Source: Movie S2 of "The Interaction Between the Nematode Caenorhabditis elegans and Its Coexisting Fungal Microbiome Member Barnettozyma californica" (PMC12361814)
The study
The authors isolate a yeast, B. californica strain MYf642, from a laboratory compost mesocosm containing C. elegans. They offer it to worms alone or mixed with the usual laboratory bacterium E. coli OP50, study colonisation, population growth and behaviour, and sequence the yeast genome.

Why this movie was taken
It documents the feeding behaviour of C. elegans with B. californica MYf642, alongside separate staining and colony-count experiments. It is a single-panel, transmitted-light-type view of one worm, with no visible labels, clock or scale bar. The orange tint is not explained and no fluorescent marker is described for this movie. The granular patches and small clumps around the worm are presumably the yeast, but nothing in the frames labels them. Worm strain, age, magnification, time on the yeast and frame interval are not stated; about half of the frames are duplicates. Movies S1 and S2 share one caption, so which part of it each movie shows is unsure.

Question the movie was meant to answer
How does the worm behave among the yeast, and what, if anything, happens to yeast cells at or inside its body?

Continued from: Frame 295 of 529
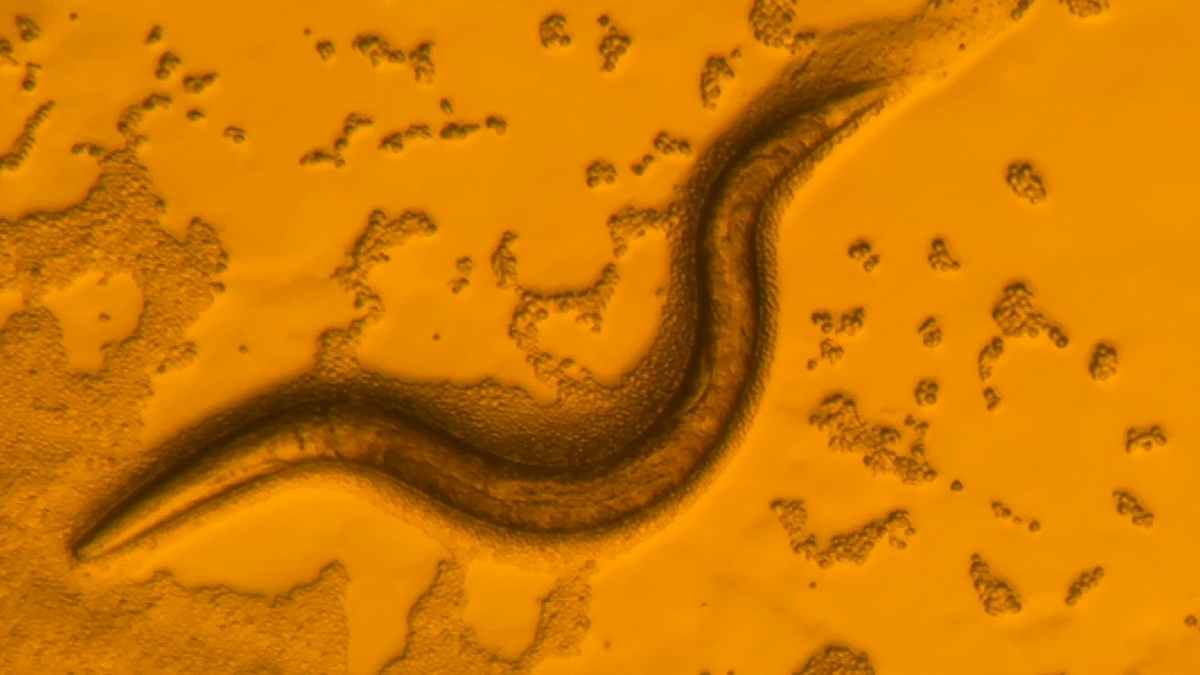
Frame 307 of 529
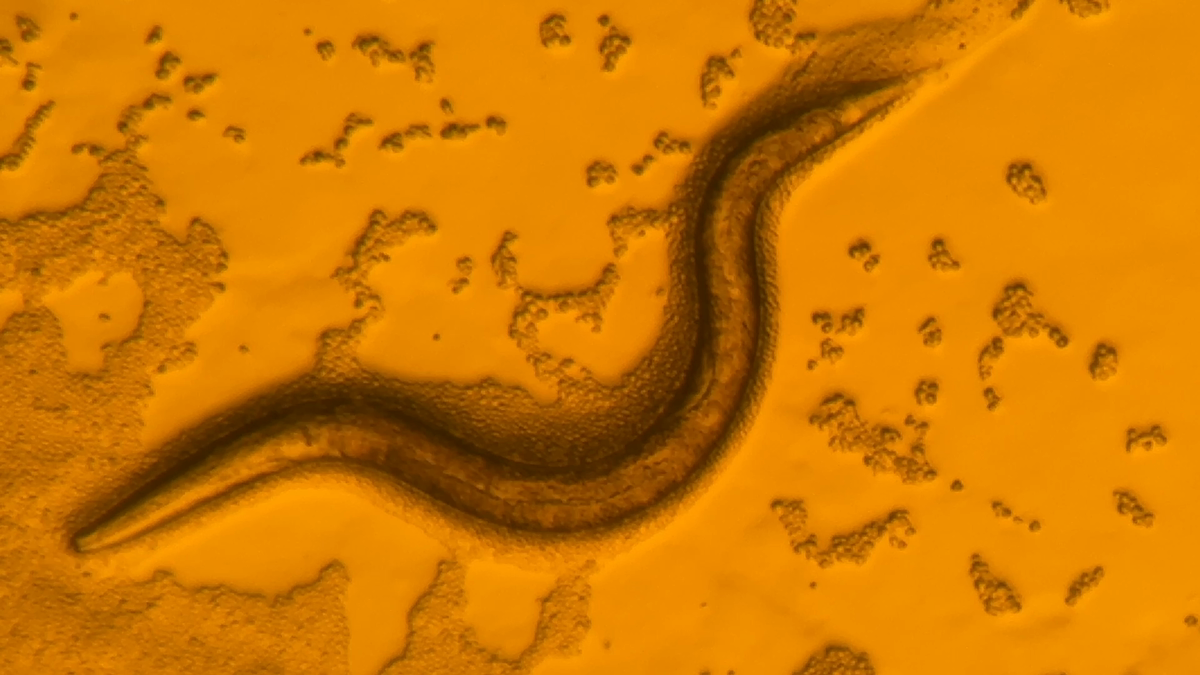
The worm's posterior muscles are probably still relaxing, and its rear regains more length, about 1% of the body here. The tail tip and the blunt end of the intestine both move gradually tailward, while the midbody bends stay in place. The nose reaches slightly further outward into the lawn, then barely tips back, so the two ends are still moving apart and backward slipping of the whole worm does not fit. The gradual return fits muscle relaxation with internal pressure and cuticle recoil re-stretching the rear, though these forces cannot be separated here.

Gut and tail now travel together, with no separate stream in the lumen, so the intestine is being carried back by the lengthening body wall. None of the granules can be identified as yeast.

This strengthens the case for a posterior contraction and recovery. The pharynx keeps beating about every five to six frames. No clear anterior contraction or expulsion near the anus is visible, and the presumed yeast at the nose stays in place, with no visible swallowing.

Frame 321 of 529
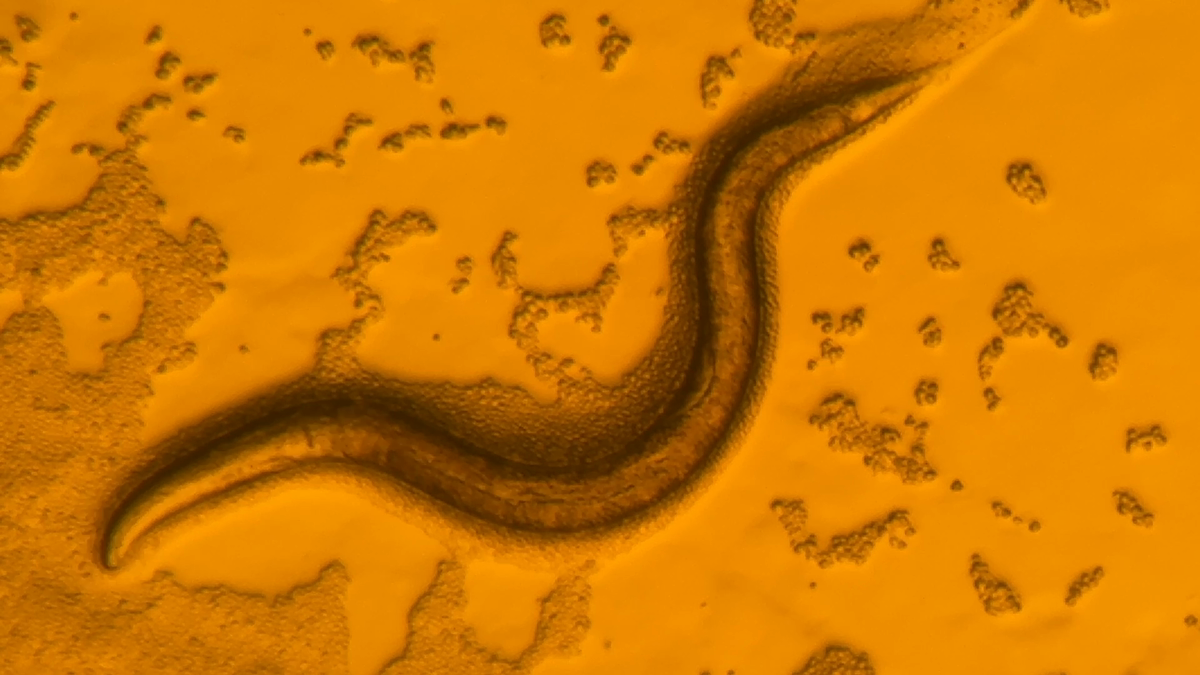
The worm returns to a slower head bend while its trunk stays parked. After little change at first, the clear pharyngeal region arches progressively and the nose swings inward, away from its earlier reach into the lawn. Muscle along the concave side is probably shortening as the opposite side relaxes. The motion resembles the earlier deep sweep, though it is shallower so far.

The nose also draws back, but the strong one-sided curvature explains most of this, and the terminal bulb has moved only slightly tailward, so an anterior defecation contraction is possible but not yet shown. The tail lengthens by about another 1% of the body and then slows, leaving the rear about 2% short of its starting position. The pale region beside the posterior gut narrows, possibly as contents resettle or the body rolls slightly; no expulsion is visible.

The grinder beats three times at its usual interval during the bend, so the pharynx keeps pumping. The presumed yeast nearby stays in place, and no cell visibly enters the mouth.

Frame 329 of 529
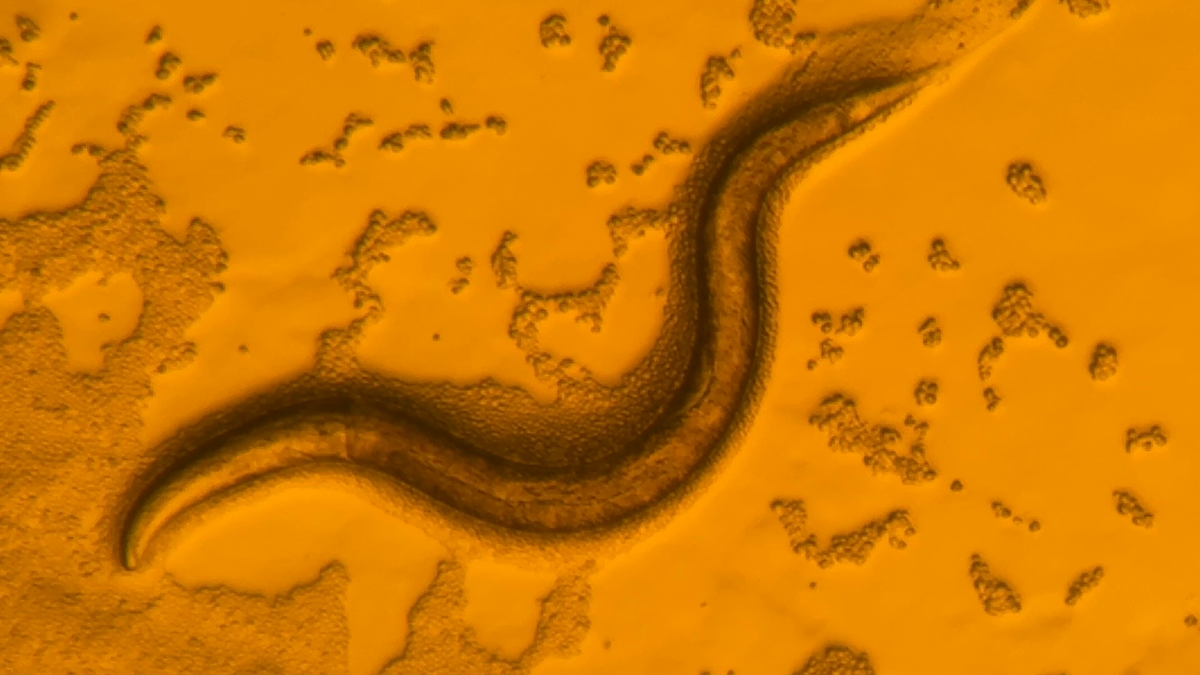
The worm is drawing its head back toward a stationary trunk, and this now looks like the anterior body contraction of the defecation program. The nose withdraws steadily through the interval instead of flicking, and the terminal bulb is carried tailward by nearly 1% of body length, while its junction with the intestine sharpens into a transverse boundary. A pure bend would mainly swing the nose sideways, but here nose and pharynx move back together, so muscles on both sides of the head are probably shortening on top of the existing curve. The front of the intestine darkens as the pharynx is pressed toward it.

The midbody holds position, so this is not backing up, and the tail begins to draw in only in the last frames. The order fits: in other work, anterior contraction follows posterior contraction, anterior curvature rises again during it, and expulsion comes at about the same time (PMC4657007). Nothing visibly leaves near the anus yet, and no swallowed yeast is seen.

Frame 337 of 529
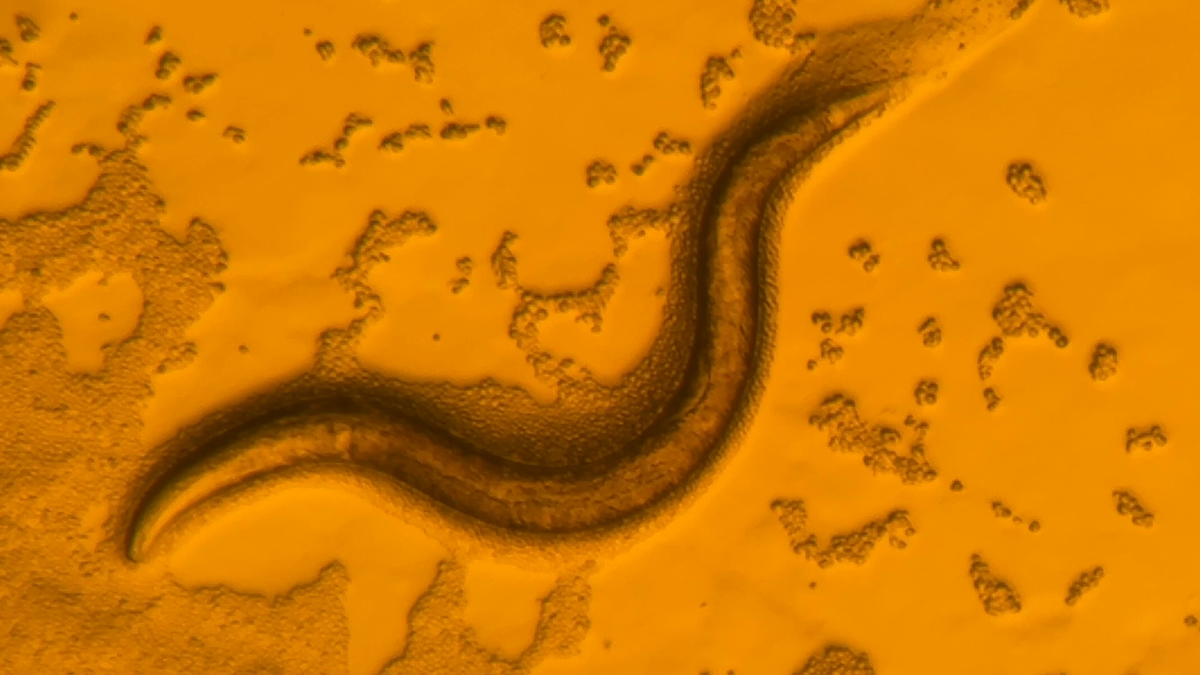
The worm shortens its rear again while its head stays drawn in, so both ends now pull toward a fixed midbody, as expected when enteric and anterior muscles contract together. The tail and the blunt end of the gut travel headward in step, by about 2% of body length, a third of the first shortening. The terminal bulb is pressed slightly further tailward. Forward creep would carry the nose outward, so contraction is the better reading.

The pump beat gives a rough clock. About 22 beats separate the start of the first rear shortening from this one, some five seconds at the usual rate near 4 Hz (PMC4791602), far too soon for a new cycle 50-60 seconds later (PMC4657007). It does match the enteric-muscle step: calcium in the motor neuron DVB begins to rise about three seconds after the posterior contraction and peaks just before expulsion (PMC3784516). AVL and DVB, unusually, excite these muscles with GABA. Unlike the first shortening, this one drives no clear stream of granules through the posterior gut.

The pale patch behind the gut moves with the tail and narrows, but nothing visibly leaves near the anus, and no yeast is seen being swallowed.

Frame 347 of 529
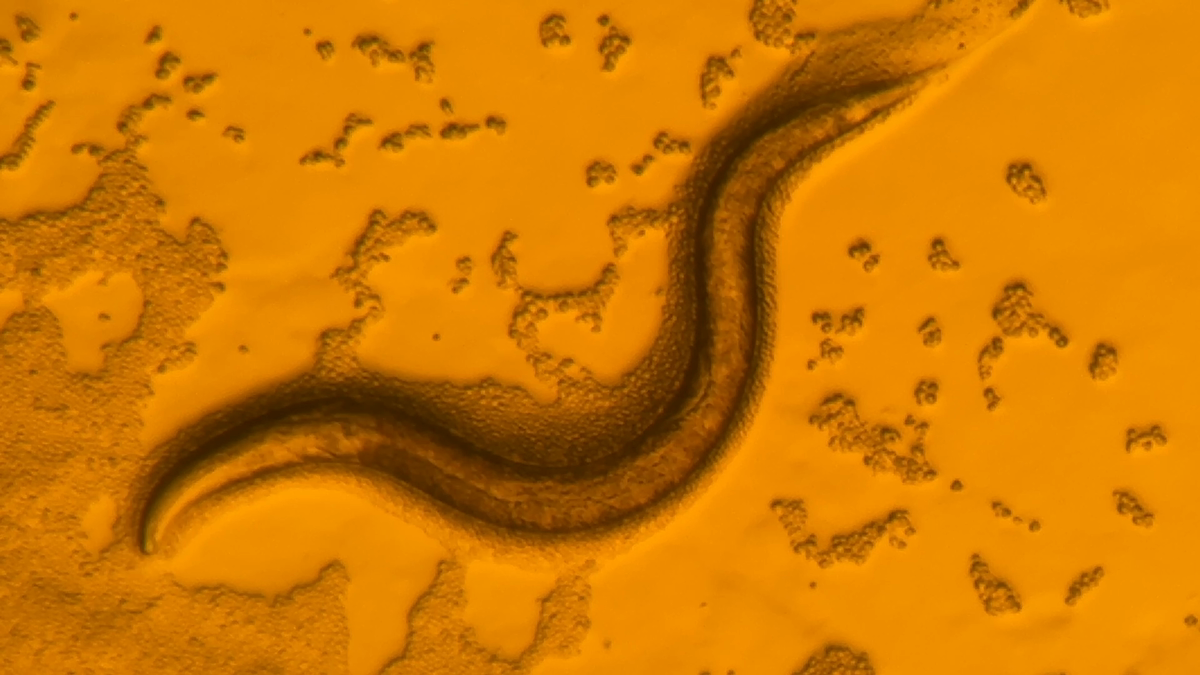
The worm's rear lengthens again after its second shortening while its head stays contracted. The tail nearly holds its place at first, then extends tailward along its old track, and the blunt gut end and pale patch move back with it. So brief a contraction fits the enteric-muscle step of the defecation program.

The nose and the terminal bulb move tailward during the same phase, the bulb by about 1% of body length, and the front of the intestine becomes darker and more compact against it. Gut tissue in the midbody does not move, so the worm is not backing along its track: the head is still shortening while the rear relaxes. Anterior and enteric contractions therefore overlap, as in other work (PMC4657007).

The pharynx resumes or keeps its beat, with the grinder rocking about twice. The small bare patch beside the head is exposed again as the nose retreats, much as when the head was last deeply bent, so it shows where the head and its film had been rather than proof of eating. No material leaves near the anus, and no cell visibly enters the mouth.

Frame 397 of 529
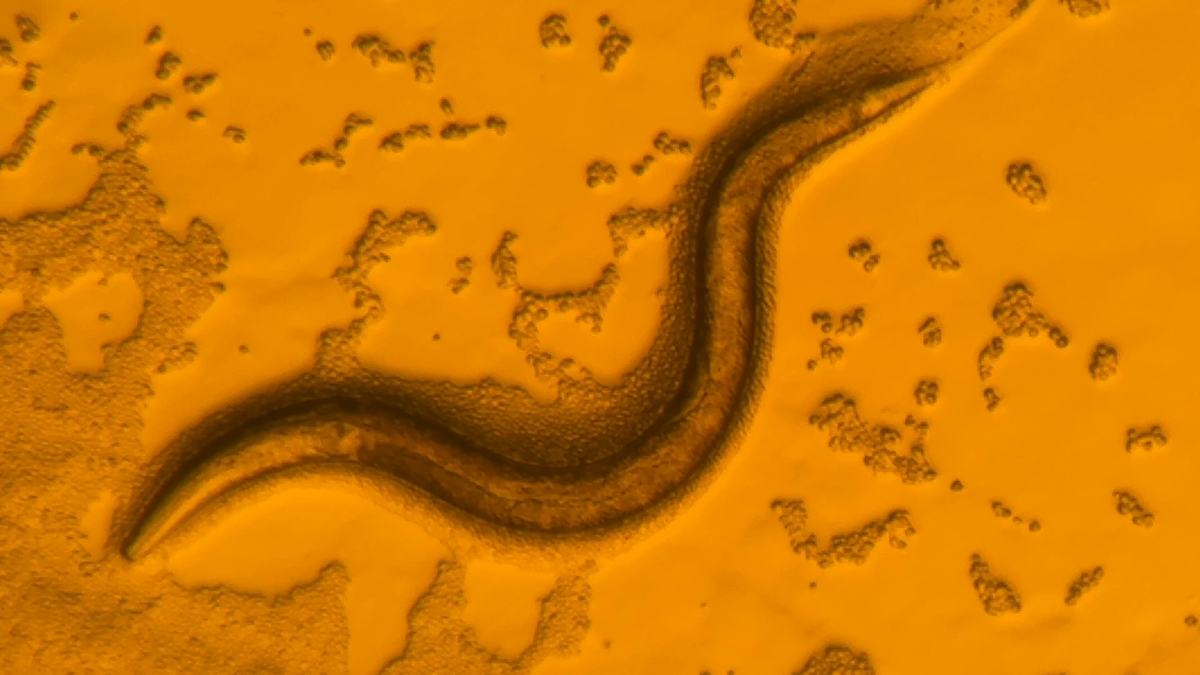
The worm goes back to local probing, with its head muscles alternately curling and extending the nose while the trunk stays parked. The nose first curls a little further inward, swings out into the presumed yeast, curls again more gradually, then straightens and ends further out than it began. The terminal bulb stays near its most tailward position at first, then begins to slide headward, so the anterior contraction is releasing slowly.

The tail finishes extending early in the interval, regaining about 1% of body length, and then holds. The rear shows no further contraction, so the defecation-like sequence has run its course. The pale patch in the rear looks rounder, perhaps from resettling contents, but nothing visibly leaves near the anus.

The grinder rocks about nine times at the same interval of five to six frames, so the pharynx pumps steadily after the sequence as it did before. The bare patch beside the nose persists without obvious clearing elsewhere in the lawn, and no cell is seen being swallowed.

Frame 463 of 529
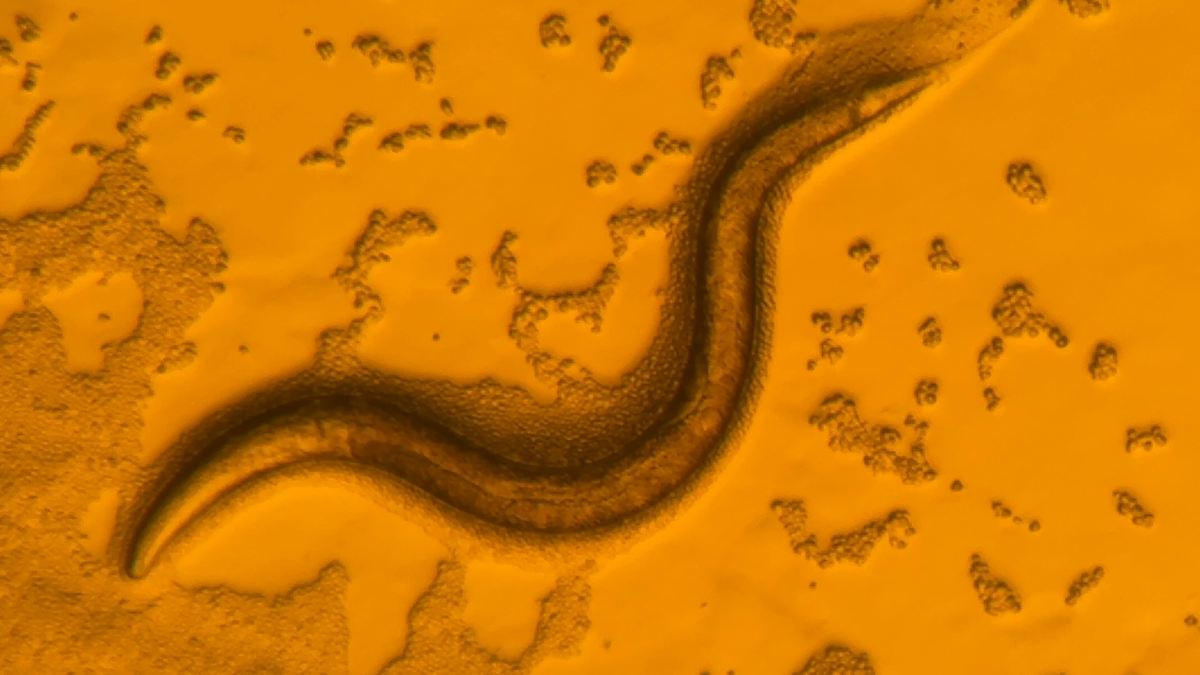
The worm keeps sampling the presumed yeast with its head muscles while its head slowly regains length. The nose curls, straightens in steps into the lawn, re-curls slightly, reaches out again and ends curled, and this last curl lies further out than the first. The terminal bulb and the front of the intestine drift headward over the same frames, while gut tissue in the midbody stays put. The greater reach therefore comes from the head lengthening again after its contraction, not from the worm creeping forward. The rear shows only a very slight headward shift, about 0.3% of body length, and no new strong shortening.

The grinder rocks about twelve times, once every five to six frames, whether the head is curled or extended. Pumping is thus steady, at a rate that head posture does not change.

The bare patch beside the nose persists and the lawn is not visibly cleared. No cell is seen entering the mouth or leaving near the anus, so the worm is staying and pumping on the yeast without visible proof of ingestion.

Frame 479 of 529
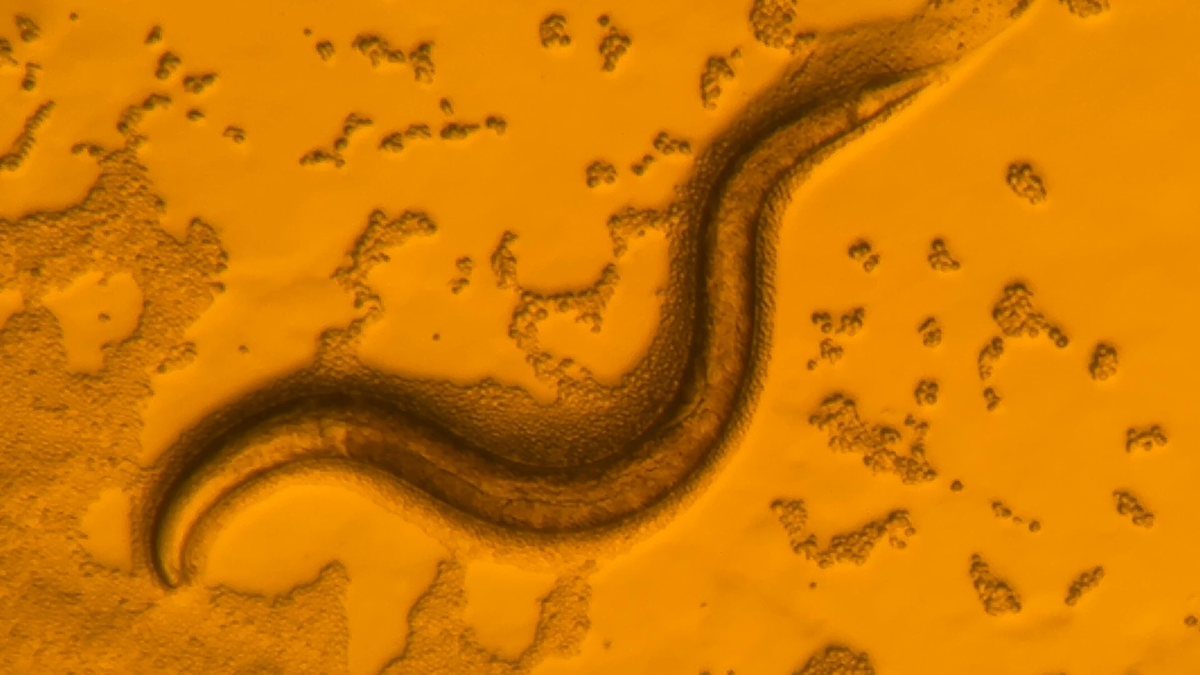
The worm now makes another slow, one-way head bend instead of alternating nose flicks. Its nose moves steadily inward along the lawn edge and the whole clear pharyngeal region arches more deeply, with no outward swing, so muscle along the concave side is probably shortening while the opposite side lengthens.

The terminal bulb continues to slide headward, the opposite of its movement in the earlier head contraction, and the rear shows no strong shortening, so a new defecation cycle is not evident. The midbody stays fixed, so the nose is carried by bending and by slow re-lengthening of the head rather than by crawling.

The grinder beats about three times at its usual interval during the bend, so pumping does not pause for it. The bare patch on the nose's outer side widens as the head leaves it and draws its film of cells along, so that space reflects head movement rather than cleared food. No cell visibly enters the mouth.

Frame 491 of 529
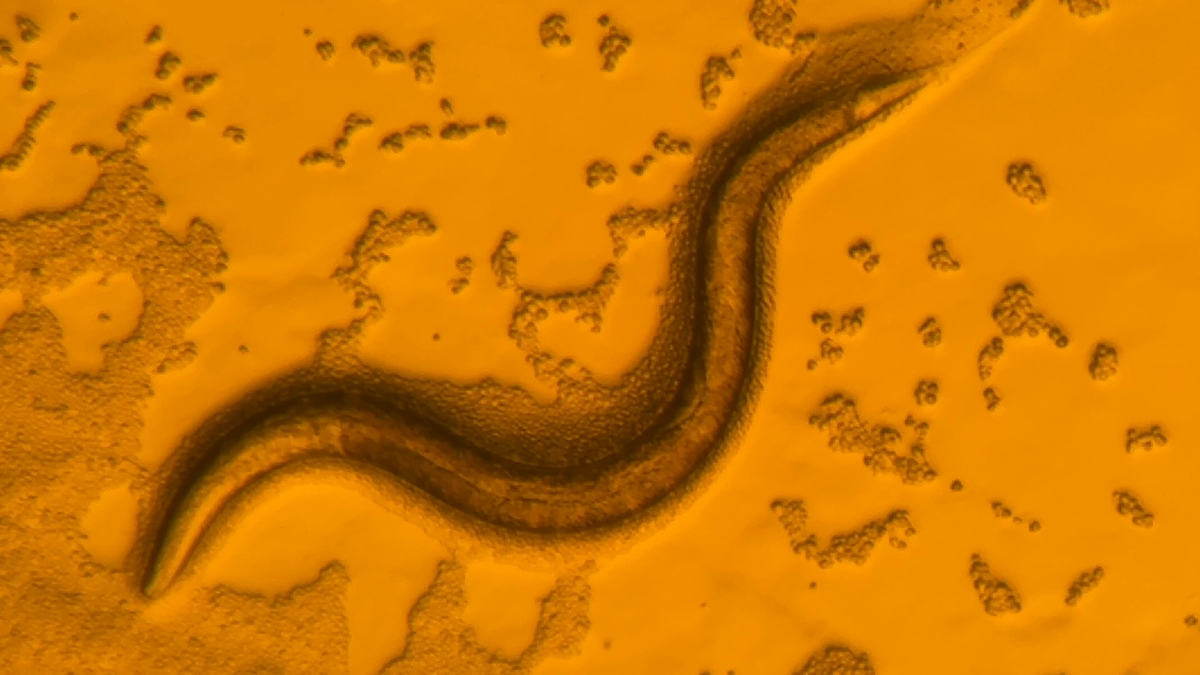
The worm releases its slow head bend by gradually straightening the head while the trunk stays parked. After a very slight further curl, the nose moves steadily outward and reaches a little further into the presumed yeast, and the arch of the clear pharyngeal region opens from the tip backward. Muscle on the concave side is probably relaxing as the opposite side shortens, with cuticle recoil helping.

The midbody holds position and the rear shows no strong contraction, so unbending explains most of the nose's gain. The terminal bulb also moves a little headward, so the last of the head's re-lengthening may add to it.

The grinder contracts about twice during the straightening, keeping its interval of five to six frames, and the boundary behind it sharpens and blurs in step, so the pharynx is pumping through the movement. The head moves back toward the bare patch on its outer side, again linking that space to head position rather than grazing. No cell visibly enters the mouth.

